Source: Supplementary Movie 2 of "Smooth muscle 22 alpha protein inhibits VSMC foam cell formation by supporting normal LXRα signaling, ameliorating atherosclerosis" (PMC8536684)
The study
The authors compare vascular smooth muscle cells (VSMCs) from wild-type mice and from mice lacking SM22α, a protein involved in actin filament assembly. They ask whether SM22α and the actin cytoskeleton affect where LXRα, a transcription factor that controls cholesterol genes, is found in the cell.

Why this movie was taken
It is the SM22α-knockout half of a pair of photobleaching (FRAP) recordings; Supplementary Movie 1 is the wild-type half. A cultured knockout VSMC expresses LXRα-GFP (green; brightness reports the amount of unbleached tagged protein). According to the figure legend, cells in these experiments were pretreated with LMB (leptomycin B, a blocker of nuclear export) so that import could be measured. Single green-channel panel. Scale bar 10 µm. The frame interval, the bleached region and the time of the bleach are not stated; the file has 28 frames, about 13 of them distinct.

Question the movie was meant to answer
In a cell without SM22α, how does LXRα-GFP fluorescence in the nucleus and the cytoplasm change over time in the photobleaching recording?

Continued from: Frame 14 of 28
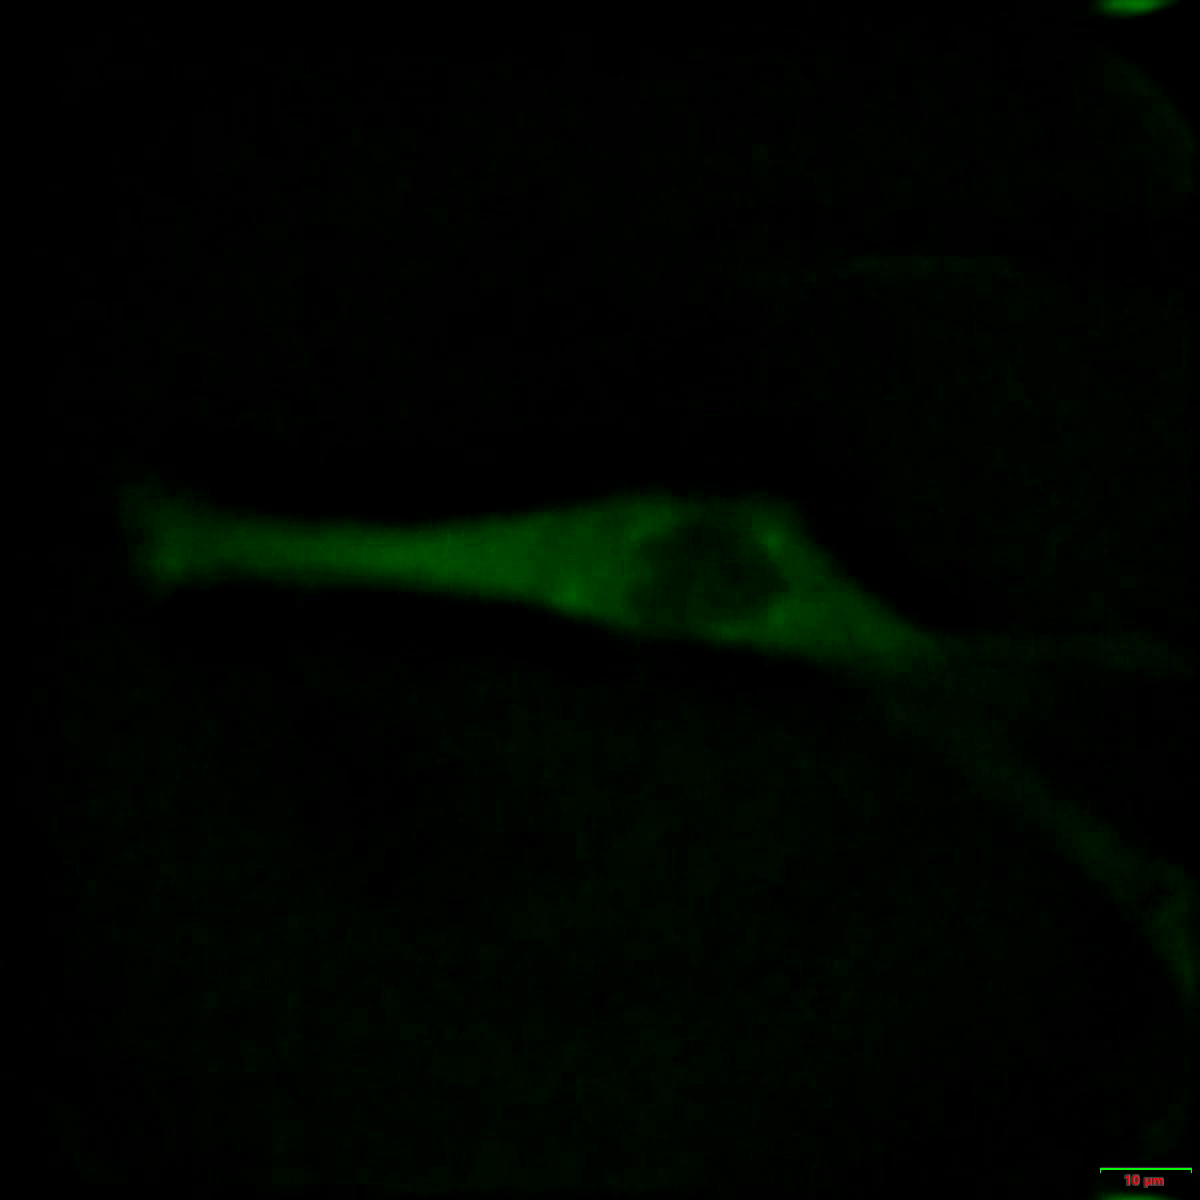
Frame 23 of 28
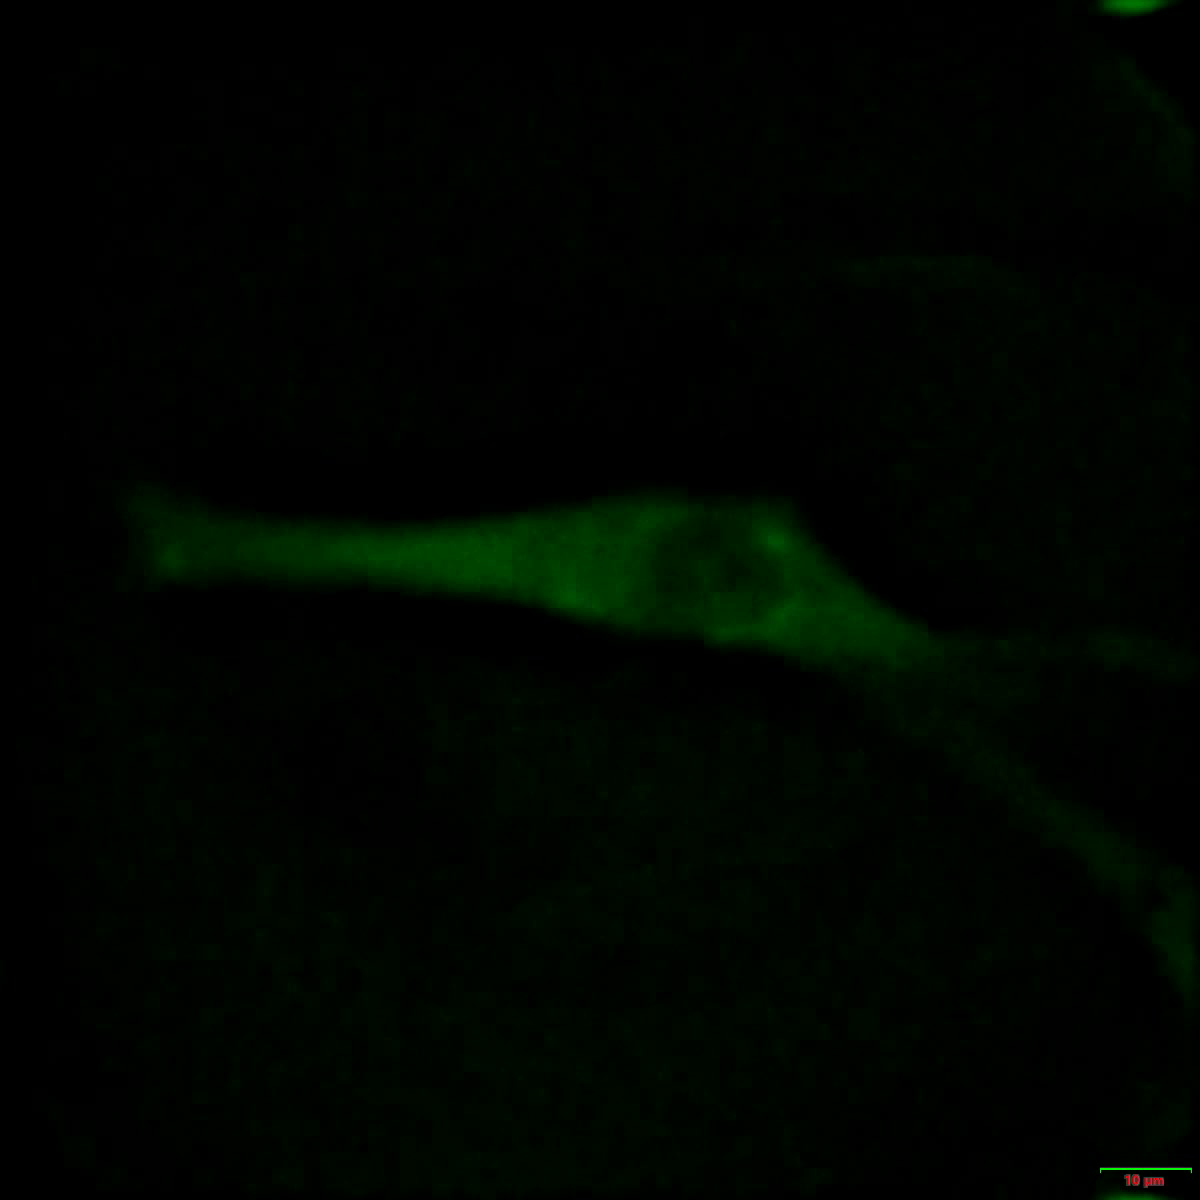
LXRα-GFP has clearly gained in the nucleus, probably by continued import: nuclear signal rises by about two-fifths while the arm fades slightly, so the nucleus climbs from about 33% to 49% of the arm's brightness. Bleaching during imaging can dim the cytoplasm but cannot add nuclear signal. Two darker patches, probably nucleoli, show again in the positions they held before the bleach, because the nucleoplasm between them has brightened more than they have. That contrast favours real nuclear receptor over a veil of cytoplasm.

Almost all of the gain appears in one step, by frame 17. The same exposure is then repeated to frame 22, so the apparent pause covers only one further exposure and is weak evidence that import stopped.

All parts of the nucleus brighten, but the strip along one long side fills to nearly cytoplasmic level, so the dark oval looks smaller. The cell and its landmarks barely move. Soluble receptor should even out quickly within a nucleus, so that strip probably includes overlapping cytoplasm. The same side was also the brighter one before the bleach, so the nucleus is partly returning to its original appearance.

The far cone has about three-quarters of the arm's brightness, close to its pre-bleach share, so cytoplasmic mixing is nearly complete. The nucleus was dimmer even before bleaching, at about 57% of the arm, so full recovery would not require it to match the cytoplasm.

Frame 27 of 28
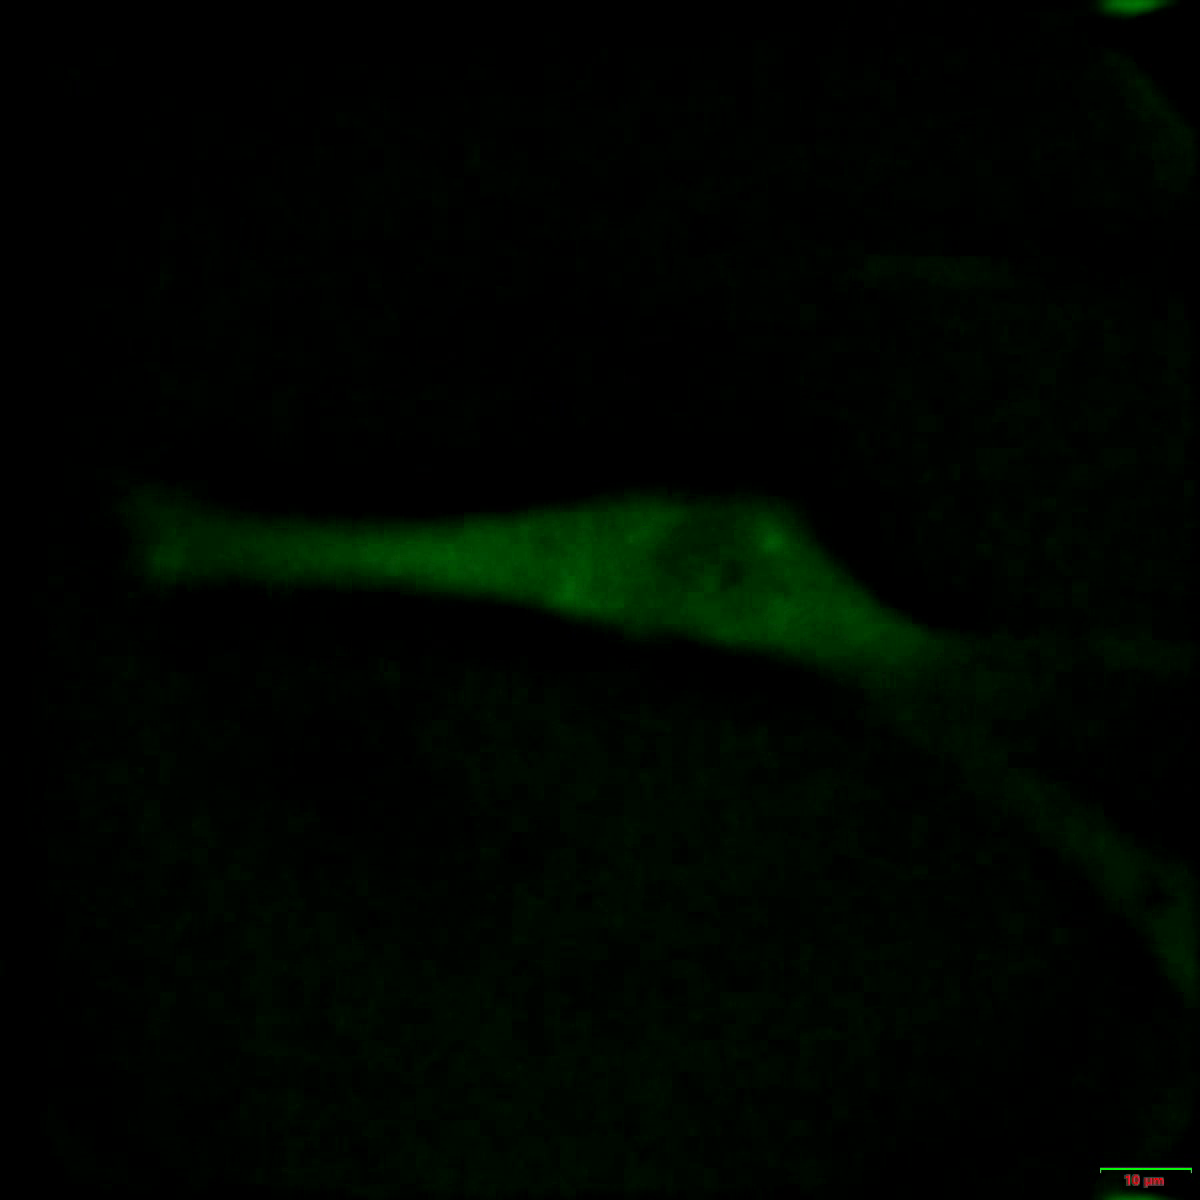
LXRα-GFP keeps gaining in the nucleus, consistent with import continuing while export is blocked. Nuclear signal rises by about a third, against roughly 8% in the arm, 15% in the far cone and 7% in neighbouring cells, so a small general brightening explains only part of it. The nucleus reaches about 61% of the arm's brightness, slightly above its pre-bleach 57%.

The dark area is now a shallow shadow with a small darker spot, probably a nucleolus, and the strip along one side merges with the cytoplasm. Overlap with cytoplasm could contribute there, and the cell's outline is slightly softer in this exposure. A nucleolus that stands out against a brighter interior favours real entry, since overlying cytoplasm alone would tend to veil it.

Overall, this cell restores its cytoplasmic distribution first and its nuclear share somewhat later, and by now both are back near their pre-bleach proportions, including the dimmer nucleus. The lower absolute brightness is no measure of incomplete recovery, because the whole field dimmed at the bleach. The return to the same modest nuclear share suggests that this is the receptor's balance in this cell, set by weak import, cytoplasmic retention or some export that LMB does not block. Any role for SM22α still depends on the wild-type comparison.

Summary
LXRα must enter the nucleus to regulate genes, and its GFP fusion is probably too large to cross nuclear pores freely. In frames 1-2, before bleaching, LXRα-GFP fills the cytoplasm of this SM22α-null cell and is weaker in the nucleus, at about 57% of the arm's brightness. By frame 3 the nucleus falls to about 10% of the arm, and the cytoplasm beside and beyond it is bleached too. The long arm shows no sign of bleaching once the dimming of the whole field is allowed for. By frame 5 mobile receptor is spreading into the bleached cytoplasm. By frame 9 that mixing is a little over half complete and the nucleus has regained about a quarter of its loss. Mixing is nearly complete by frame 17, and by frame 27 the nucleus is back at about 61% of the arm.

The dark oval of frames 3-9 is larger than the dark area of frame 1, so the edges of the pre-bleach nucleus, especially along one long side, were probably nearly as bright as cytoplasm. The later "shrinking" oval is therefore largely a return to the original pattern. The file holds about eleven different exposures, each shown for two to six frames, and intervals are unknown, so no rates follow.

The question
Nuclear and nearby cytoplasmic LXRα-GFP drops between frames 2 and 3. The cone beyond the nucleus then rises from about 32% of the arm's brightness (frame 3) to 58% (frame 9), 75% (frame 17) and 80% (frame 27), against 78% before the bleach. The nucleus rises at every new exposure, from 10% to 23%, 47% and 61% at the same frames. Cytoplasm recovers first and the nucleus follows with a moderate lag. Relative to the cytoplasm, recovery is essentially complete.

Absolute recovery cannot be judged, because neighbouring cells also drop to about a third at frame 3. Overlapping cytoplasm may add some nuclear signal, but the nucleoli reappear and the cell's landmarks stay in place, which favours real entry.

The wild-type recording (Movie 1) looks different. Its nucleus starts brighter than the cytoplasm, at about 1.3 times, falls to about 6% and climbs steadily to about 87% at its last frame, still short of its starting share. The knockout cell thus regains more of its own starting share, but from a much lower level. With one cell each and unstated intervals, this cannot be read as faster import without SM22α.

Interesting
1. Under LMB, this cell's nucleus never holds more receptor per area than its cytoplasm, unlike the wild-type nucleus before bleaching. It also returns to almost exactly its pre-bleach share (frames 1, 27). If export were fully blocked, bleached receptor would stay inside and only net accumulation could restore the signal. Two-way exchange, through CRM1-independent export or incomplete block, explains the match more simply. Confidence: fairly high for the pattern, low for the cause. Test by varying LMB duration with a CRM1-cargo control, and by bleaching the cytoplasm to watch nuclear loss.

2. Cytoplasmic receptor spreads ahead of nuclear refilling (frames 3-14), so most of it is probably not firmly anchored, though transient binding remains possible. The two processes overlap, so supply past the nucleus may also limit early import. Confidence: fairly high for mobility. Test with fast cytoplasmic FRAP or FCS, comparing free GFP, more wild-type cells and actin drugs.

3. A bright spot beside the nucleus on its far side, weak after bleaching, returns in the same place (frames 1, 9, 27). It could be a thicker region or a structure that exchanges receptor. Confidence: high for recurrence, low for meaning. Test with z-stacks, a co-expressed volume marker, and ER and Golgi labels.

